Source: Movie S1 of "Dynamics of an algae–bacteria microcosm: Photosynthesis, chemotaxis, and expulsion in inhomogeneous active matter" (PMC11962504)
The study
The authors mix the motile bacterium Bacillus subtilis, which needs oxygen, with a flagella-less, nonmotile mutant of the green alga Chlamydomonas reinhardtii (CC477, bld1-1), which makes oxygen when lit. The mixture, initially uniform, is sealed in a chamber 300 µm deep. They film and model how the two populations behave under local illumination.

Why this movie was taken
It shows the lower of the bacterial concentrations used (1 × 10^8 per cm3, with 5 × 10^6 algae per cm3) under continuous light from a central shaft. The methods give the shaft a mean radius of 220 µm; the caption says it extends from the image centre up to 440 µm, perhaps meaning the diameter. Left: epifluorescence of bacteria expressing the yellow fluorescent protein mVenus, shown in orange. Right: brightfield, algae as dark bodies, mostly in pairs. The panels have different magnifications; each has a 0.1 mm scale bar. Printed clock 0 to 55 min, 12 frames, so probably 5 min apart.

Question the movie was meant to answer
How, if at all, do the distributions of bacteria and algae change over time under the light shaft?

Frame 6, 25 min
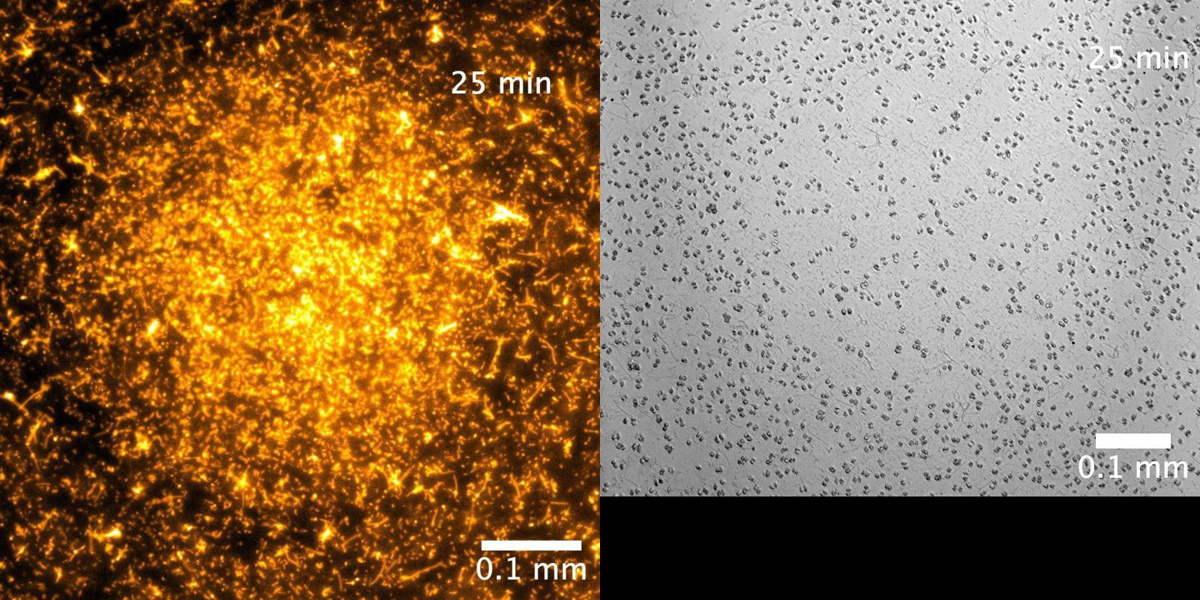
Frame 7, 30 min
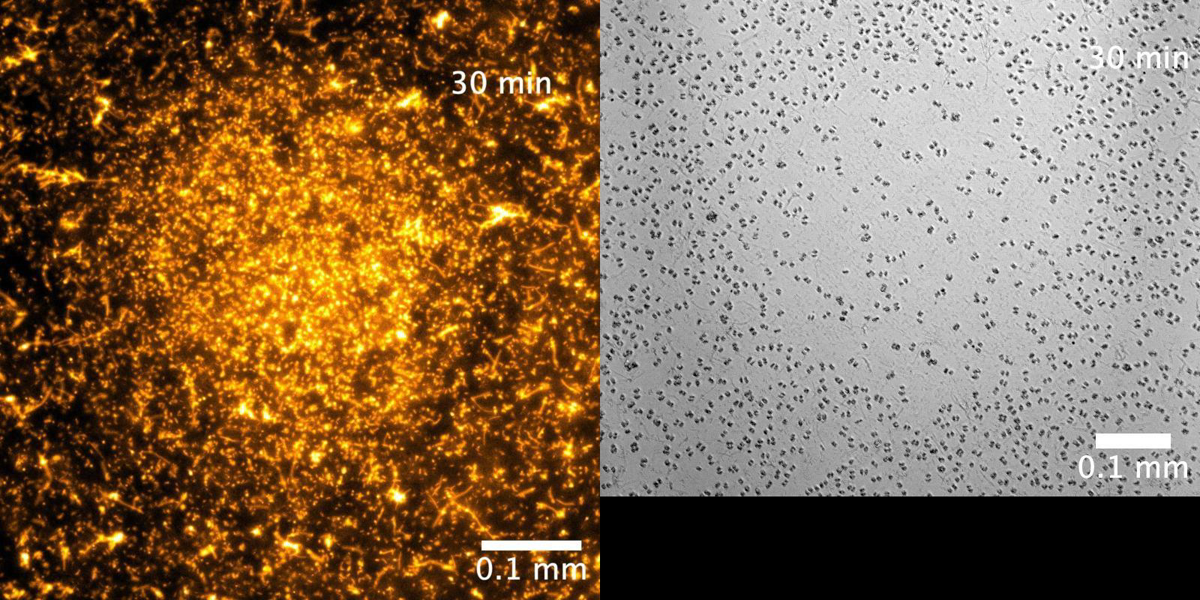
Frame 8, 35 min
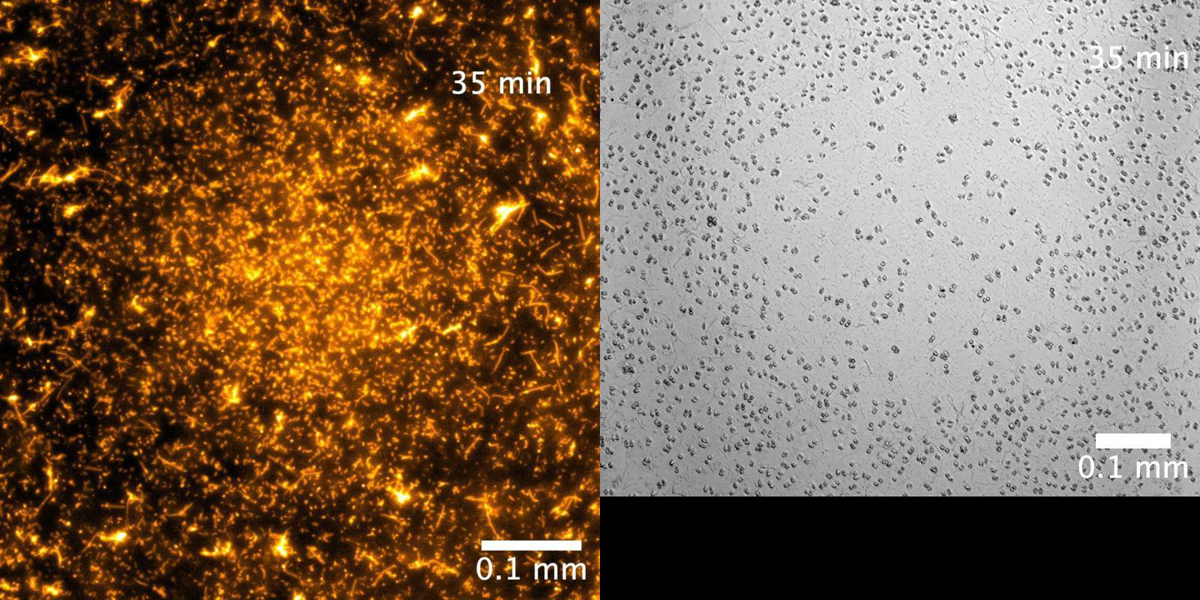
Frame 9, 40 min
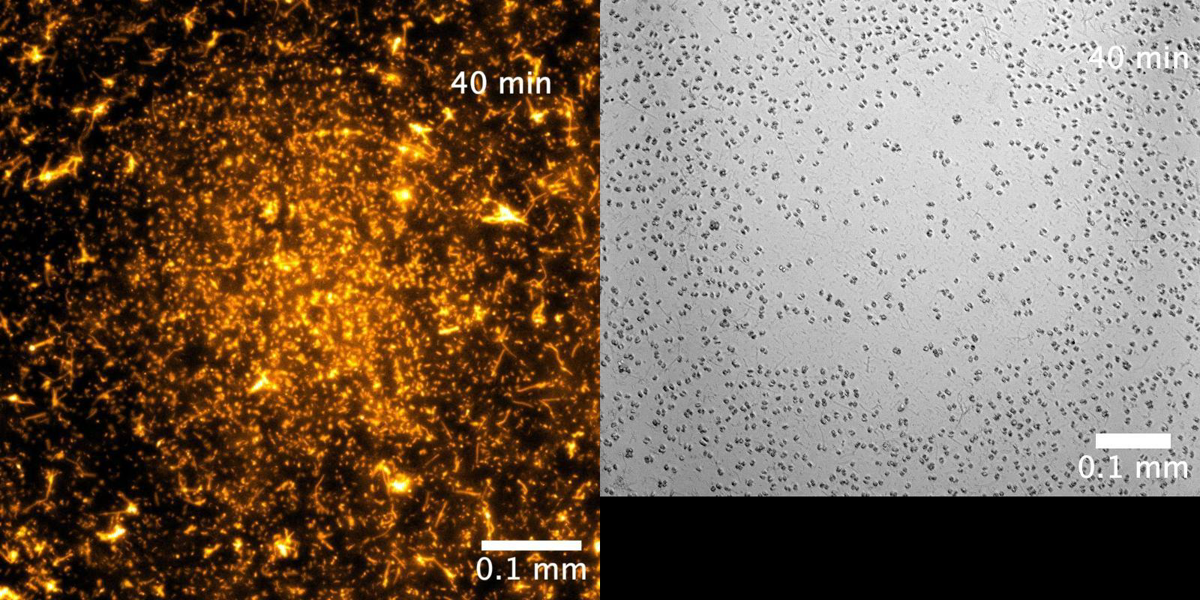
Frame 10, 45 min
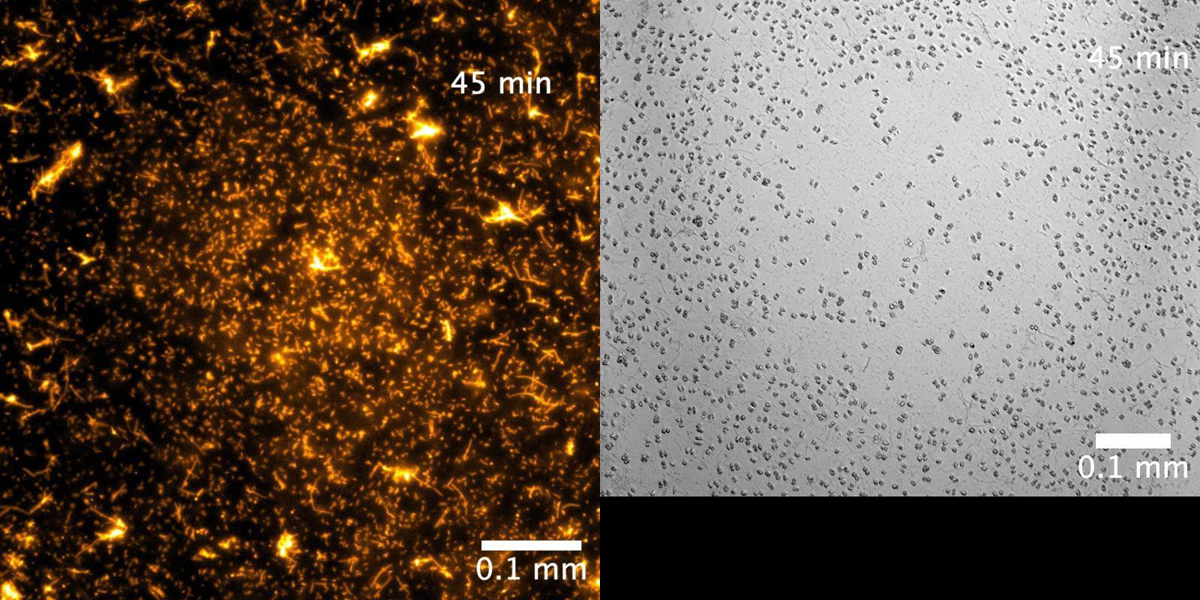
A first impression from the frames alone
The bacterial crowd collapses while the light stays on, after algal depletion has begun. Seen: the patch fills by 15 min, dims slightly at 20 min, opens gaps from 25 min and shrinks to a faint excess about twice the flank density by 55 min. The order is bacteria in, algae out, bacteria loosen. Inference: a self-limiting delayed negative feedback, in which the crowd removes its own oxygen source, producing a transient pulse of aggregation under constant light. Chamber-wide oxygen depletion, slower motility, light damage or receptor adaptation could also do this.

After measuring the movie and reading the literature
Bacterial crowd fades while the light stays on
Bacteria crowd into a lit patch of oxygen-making algae, then thin out over about 40 minutes although the light stays on; the source paper already reports, plots and models this, and finds that its model with loss of algae alone does not explain how fast they leave.

When a shaft of light is switched on in a sealed mixture of oxygen-making algae and oxygen-seeking bacteria, the bacteria crowd into the light and later thin out, although the light stays on. This is seen in the one low-density movie and in two of two still-image repeats in the supplement. The cause is untested: oxygen was not mapped and the algae were not immobilised, here or, as far as I found, in the paper.

The patch-centre signal rises about 4.4-fold by 10 min, five minutes before the stated peak, and is back at its start by 55 min. Several measurements shrink the claim. The final 'twice the flank' is mostly uneven imaging, since the ratio was already 1.6 in the first frame; the corrected excess is 1.2-1.3 in the core and 1.0-1.1 over the lit zone. The whole field brightens and then dims. Between 35 and 55 min mean signal falls 62-64%, but in-focus spots fall only about 29%, so much of the late change is lost haze. Spot contrast falls 12% in the lit zone and 25% in the flank: some dimming or offset is possible, but too little to produce the fade alone.

The order holds. Algae fall 33-38% between 15 and 35 min and a further 8-18% by 55 min over 12 counting settings. The first reader's feedback, in which the crowd pushes out its own oxygen source, is therefore plausible. It looks incomplete, because the late bacterial loss outpaces the late algal loss; by how much depends on the measure.

Movie S2, with five times more bacteria, never forms an inward crowd, nor do its two repeats. Movie S3 shows only algae. Algae alone do not move in the light.

The nearest known paper is the source itself, where nothing in the observation is left as new. It says bacteria return to uniformity after algal expulsion for lack of a stimulus, and shows it in Figs. 2A, 3A and 6. It goes further: its feedback model decays too slowly because half the algae remain, so adaptation or falling oxygen output is suggested. Its supplement notes that, without algae, bacteria at this density stop swimming within 20-25 min, and earlier work shows steady accumulation in maintained oxygen gradients. So adaptation is unproven, and which process causes the late loss stays open.

Verdict: real, already described, plotted and modelled by the authors.

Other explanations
1. Adaptation of bacteria (the authors' proposal): fits Fig. 6 with tau_a = 1200, but as one added parameter with no independent test. Against: PMC5516866 measured steady accumulation in maintained gradients, with weaker response above 20% oxygen. Contributor, about 40%.
2. Chamber-wide oxygen shortage and loss of motility: without algae, motility at 1e8 per cm3 ceases in 20-25 min; bright stationary clumps appear in the flank. Against: stopped cells should stay, not disperse. Contributor, about 40%.
3. Less oxygen per alga with time: named by the authors, untested. About 30%.
4. Bleaching, offset or display change: spot contrast falls 12% (lit) and 25% (flank) at 35-55 min, and the background floor drops below its start; excitation was brief. Against as sole cause: centre-minus-flank difference and corrected contrast also fall, and in-focus spot density falls. Sole cause under 5%; inflates the late loss, about 40%.
5. Loss from the imaged depth or clumping: haze is lost more than in-focus spots in a 300 µm chamber. Contributor, about 35%.
6. Light damage: 20 µW, algae stated viable; bacterial damage not tested. Under 10%.

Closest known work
PMC11962504 (opened, source paper): same movie, same rise and retreat, same order, same proposed feedback and its failure to match the speed; nothing in the observation is left as new. PMC5516866 (opened in part): B. subtilis aerotaxis in imposed oxygen gradients; same taxis, no algae, no self-limiting collapse. PMC8633776 (not opened): self-generated oxygen gradients and reversible aggregation of motile Chlamydomonas; there the algae aggregate. PMC6525433 (not opened): aerotactic bands in Azospirillum. Five searches gave no other light-shaft algae-bacteria case.

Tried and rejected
Spot counting as the only density measure: saturates when spots merge. Raw centre/flank ratio: already 1.6 at 0 min. Clump brightness as a bleaching control: the clumps are saturated, so replaced by in-focus spot contrast. 'Algae plateau after 35 min': weakened to a slowing, 8-18% further loss. Algal counts in Movie S2: too noisy (up to 1.26 early), not used. A check returned no output and was rerun as checks.

